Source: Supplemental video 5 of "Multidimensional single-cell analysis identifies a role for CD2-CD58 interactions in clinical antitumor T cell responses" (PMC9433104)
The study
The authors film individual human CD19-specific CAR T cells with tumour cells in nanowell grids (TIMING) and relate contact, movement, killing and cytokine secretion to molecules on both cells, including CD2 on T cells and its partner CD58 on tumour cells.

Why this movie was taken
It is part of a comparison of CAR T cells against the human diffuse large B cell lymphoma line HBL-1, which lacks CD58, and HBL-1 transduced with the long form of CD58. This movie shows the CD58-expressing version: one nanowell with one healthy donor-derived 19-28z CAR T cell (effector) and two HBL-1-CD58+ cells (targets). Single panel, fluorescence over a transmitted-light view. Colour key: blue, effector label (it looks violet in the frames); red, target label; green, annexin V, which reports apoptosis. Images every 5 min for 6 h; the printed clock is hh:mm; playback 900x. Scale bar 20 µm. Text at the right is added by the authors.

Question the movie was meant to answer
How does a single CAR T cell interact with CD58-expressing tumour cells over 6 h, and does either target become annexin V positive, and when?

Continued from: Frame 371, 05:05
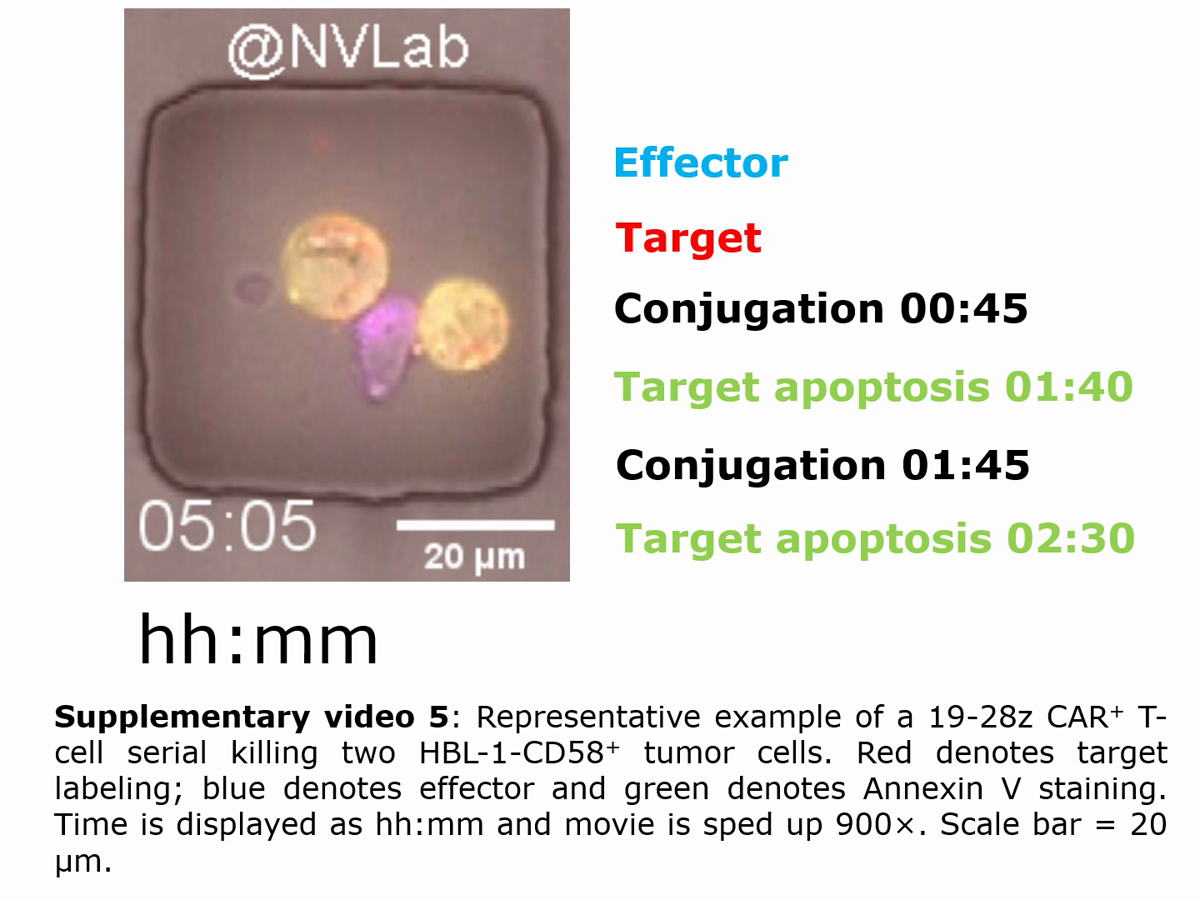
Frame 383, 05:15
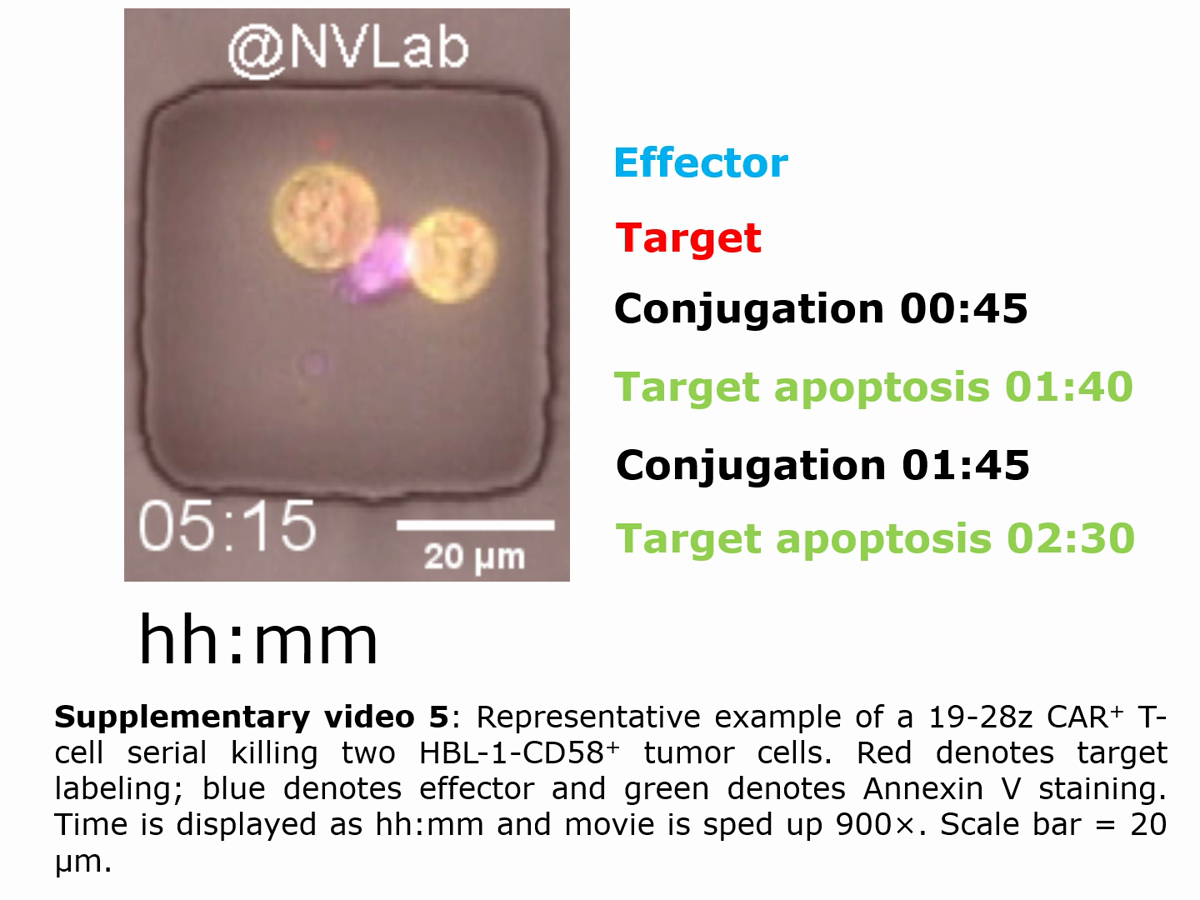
The CAR T cell now drives broad end first into the cleft and carries both dead targets with it, which favours a migrating cell with its leading edge toward the targets over one pulling free. By 05:10 it has advanced only about 2 µm and its rear has shortened into a ragged edge, while the targets' centres close from about 18 to 14 µm and they touch. In the next 5 minutes it moves about 8 µm forward, wedges between them and reopens the spacing to about 17 µm, as both targets shift 4–6 µm in broadly the same direction. Loose material moves the opposite way during this push, so protrusion and traction through residual adhesion probably do the work.

Fine projections remain on the trailing side, consistent with retraction fibres or a ruffled uropod.

The first target's pale region again gives way to mottling, fitting rotation; its diameter holds at about 14 µm. Both targets stay annexin V positive and unfragmented. The T cell shows no clear annexin V; its bright border with the second target is probably overlapping signal.

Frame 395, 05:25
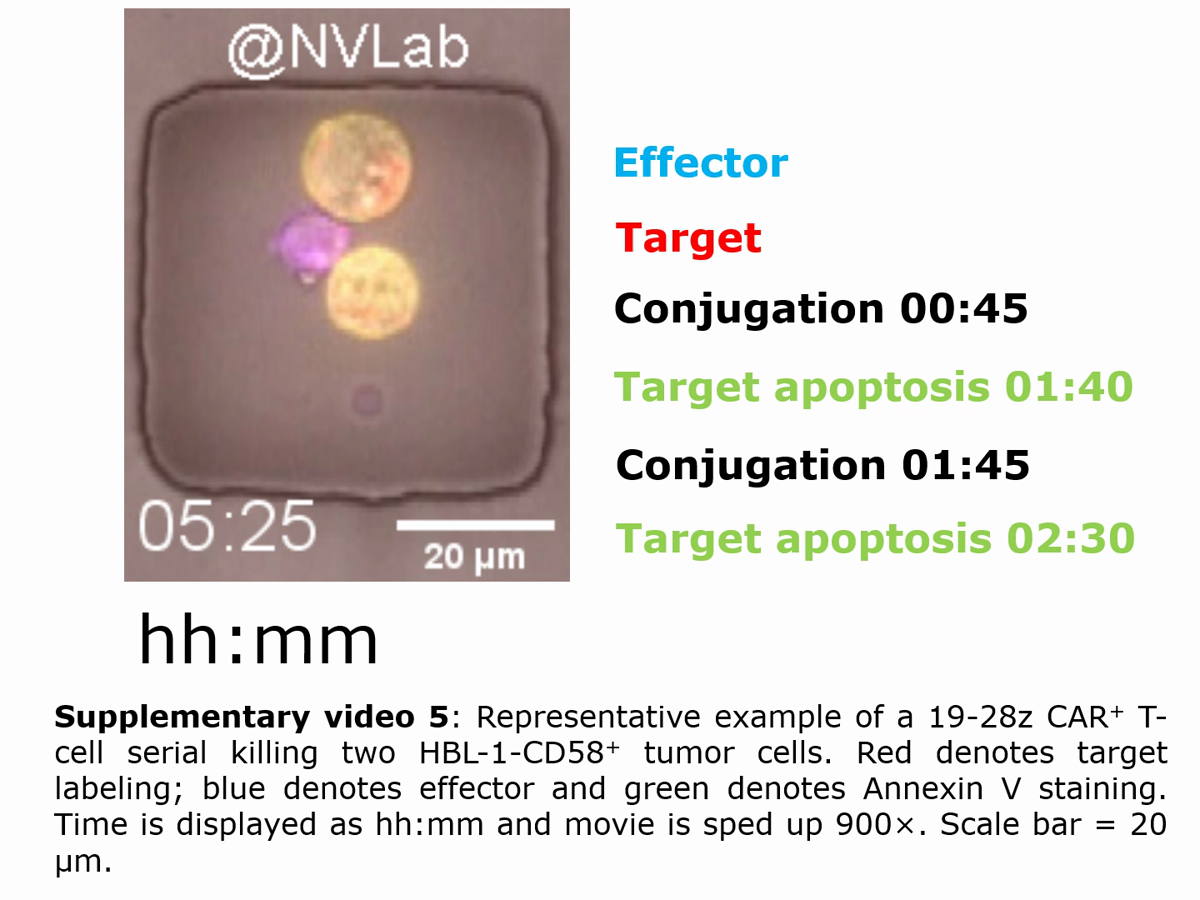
The CAR T cell's forward drive into the cleft was brief. It backs partly out while keeping both contacts, then the trio turns as one linked body. By 05:20 the T cell has slid about 5 µm outward and stretched to about 13 µm, which weakens my reading at 05:15 of a steadily advancing migrating cell. By 05:25 the targets have swung 7–9 µm in opposite directions, turning the pair about 60°, and the T cell has travelled about 10 µm around with them. The targets stay about 16 µm apart and their midpoint barely moves. Loose material shifts only about 3 µm, so T-cell traction through residual adhesion is a likely cause, though a local eddy could also rotate them.

The T cell ends compact and knobby, with a small bead near the second target, perhaps a bleb, retraction remnant or shed fragment. The bright border has gone, supporting signal overlap; the T cell remains annexin V negative. Both targets stay positive and unfragmented. The first keeps enlarging, to nearly 15 µm while the second stays at 12 µm, and again shows its pale region, fitting rotation.

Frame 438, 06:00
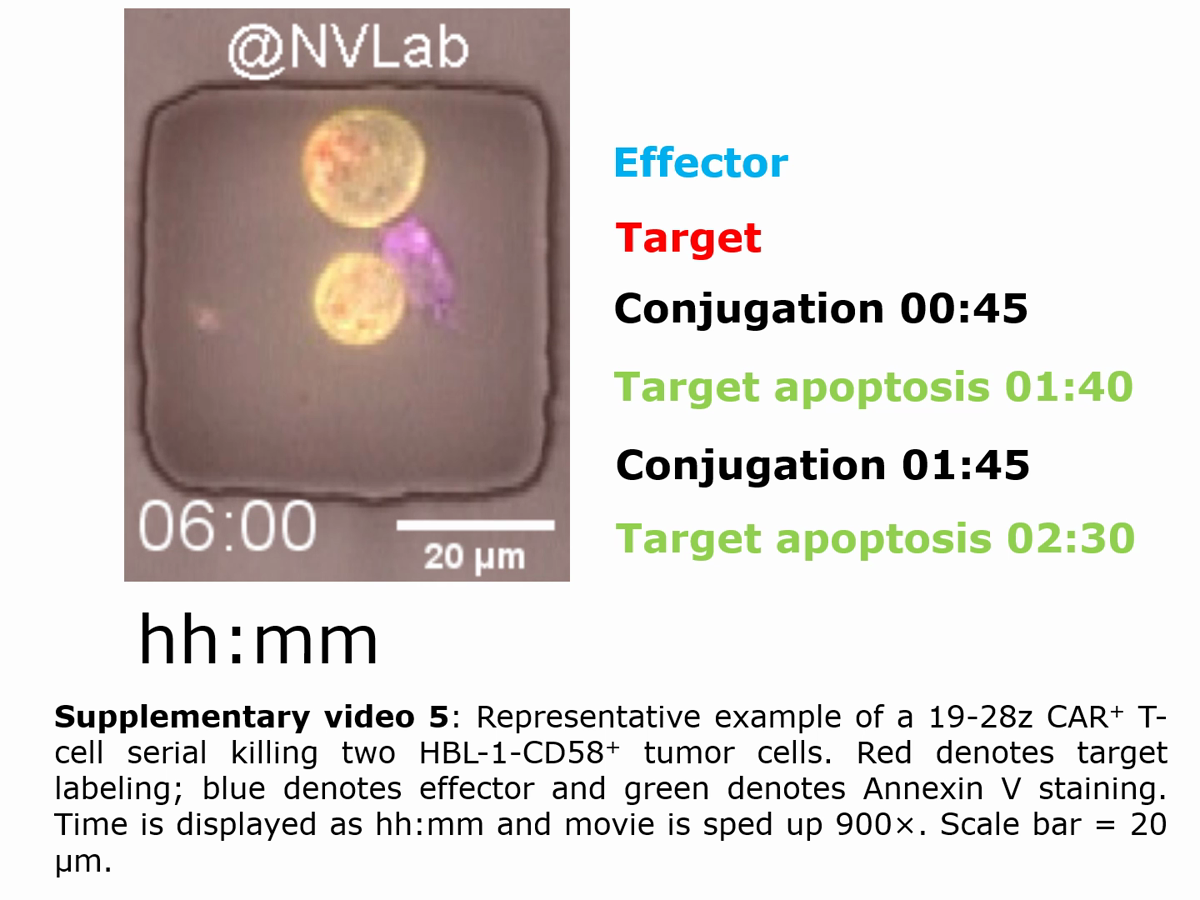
The CAR T cell ends the recording alive, motile and still attached, having killed both lymphoma cells without leaving either for good. By 05:35 it has sent a broad, thin lobe away from the pair while its narrow, dense end stays in the cleft. By 05:40 it has crossed to the opposite side, and the targets' centres have opened from about 13 to 20 µm, so it probably squeezed between them. It then compacts, extends outward again at 05:50–05:55, to nearly 20 µm, and by 06:00 lies along the second target. Protrusion away from an anchored rear resembles attempted migration restrained by residual adhesion, whose molecules remain untested here.

The first target's enlargement, under way since about 04:50, continues: about 14.6 µm at 05:25, 15.2 at 05:45 and 16 at 06:00, against a steady 13 µm before it began. If it stays spherical, its volume has nearly doubled. The second keeps to about 12 µm, so a general focus or scale change is unlikely. This fits osmotic swelling as the membrane fails, an early step toward secondary necrosis, although local flattening or lifting could contribute. Both targets remain annexin V positive and unfragmented; the T cell shows no annexin V.

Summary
One CAR T cell searches, adheres, kills and re-engages within a closed well. It starts polarised and unattached, touches the larger lymphoma cell at about 00:35, parts from it by 00:40 and is conjugated by 00:45. CAR-CD19 recognition and CD2-CD58 adhesion probably hold this contact while the T cell changes shape and swings its target about. That target stops blebbing and shrinks from about 16 to 13 µm, then annexin V appears at 01:40, so phosphatidylserine is exposed, probably after perforin and granzyme delivery activates caspases. The T cell is already moving onto the second target, conjugated by the authors' mark at 01:45. At 01:50 it wraps this cell while its rear still touches the first. The second target becomes annexin V positive at 02:30, most strongly on the side facing the T cell, and all round by 02:50.

The T cell then survives, annexin V negative, for another 3.5 hours. It keeps crawling between its dead targets, pulling them together and parting them, probably by actin protrusion and actomyosin contraction through persisting adhesion. At 06:00 it remains beside both, still round and unfragmented, though the first has been enlarging since about 04:50.

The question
The movie clearly answers whether and when the targets die: both become annexin V positive, the first at 01:40 and the second at 02:30, about 55 and 45 minutes after conjugation. Sampling allows about 5 minutes' uncertainty, and annexin V lags the lethal hit by an unknown time. Frames at 00:45, 01:40, 01:50 and 02:30 show the sequence.

It also shows how the T cell interacts: mobile, force-bearing contacts, overlapping engagement and prolonged attachment after death. It only partly explains the mechanism, because receptors and granules are unlabelled. In the companion movie with parental, CD58-negative HBL-1, one T cell conjugates at 00:35, its target is marked apoptotic only at 03:05 (with a weaker signal earlier, from about 01:30), and the other target survives to 06:00. That fits a role for CD58 in faster, serial killing, but one well each cannot show that CD58 caused the difference.

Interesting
First, the T cell stays with dead targets for hours, although target caspase activity promotes release in other cytotoxic T cells (PMC6470706). In the companion movie the T cell also keeps its dead, CD58-negative target for about 2 hours before leaving at 05:15, so CD2-CD58 binding is not required for long attachment; CAR-CD19 or integrins could suffice. Whether CD58 prolongs it is open, since confinement keeps the cells close. Testing: compare dwell times over many wells with and without CD58, add CD2- or CD19-blocking antibodies after death, and image T-cell calcium.

Second, both tumour cells bleb reversibly before visible contact, then become smooth and smaller before annexin V appears, and the second exposes phosphatidylserine first on the T-cell side. Shrinkage may be an early step after the hit, and the one-sided signal may mark where perforin acted, because perforin alone can flip phosphatidylserine (PMC3171411). Confidence is moderate for the observations and low for the cause, because untouched cells also retract blebs and targets rotate. Testing: film targets carrying calcium and caspase-3 reporters, with labelled T-cell granules, at shorter intervals.

Third, the first target holds near 13 µm until about 04:45, then grows to about 16 µm by 06:00, while the second stays near 12 µm. It had shown a pale internal region on and off since about 03:00. This may be swelling toward secondary necrosis, about 3 hours after annexin V appeared. Confidence is moderate that it enlarges, low for the mechanism, as flattening could contribute. Testing: add a membrane-impermeant DNA dye, measure volume in z-stacks and film longer.

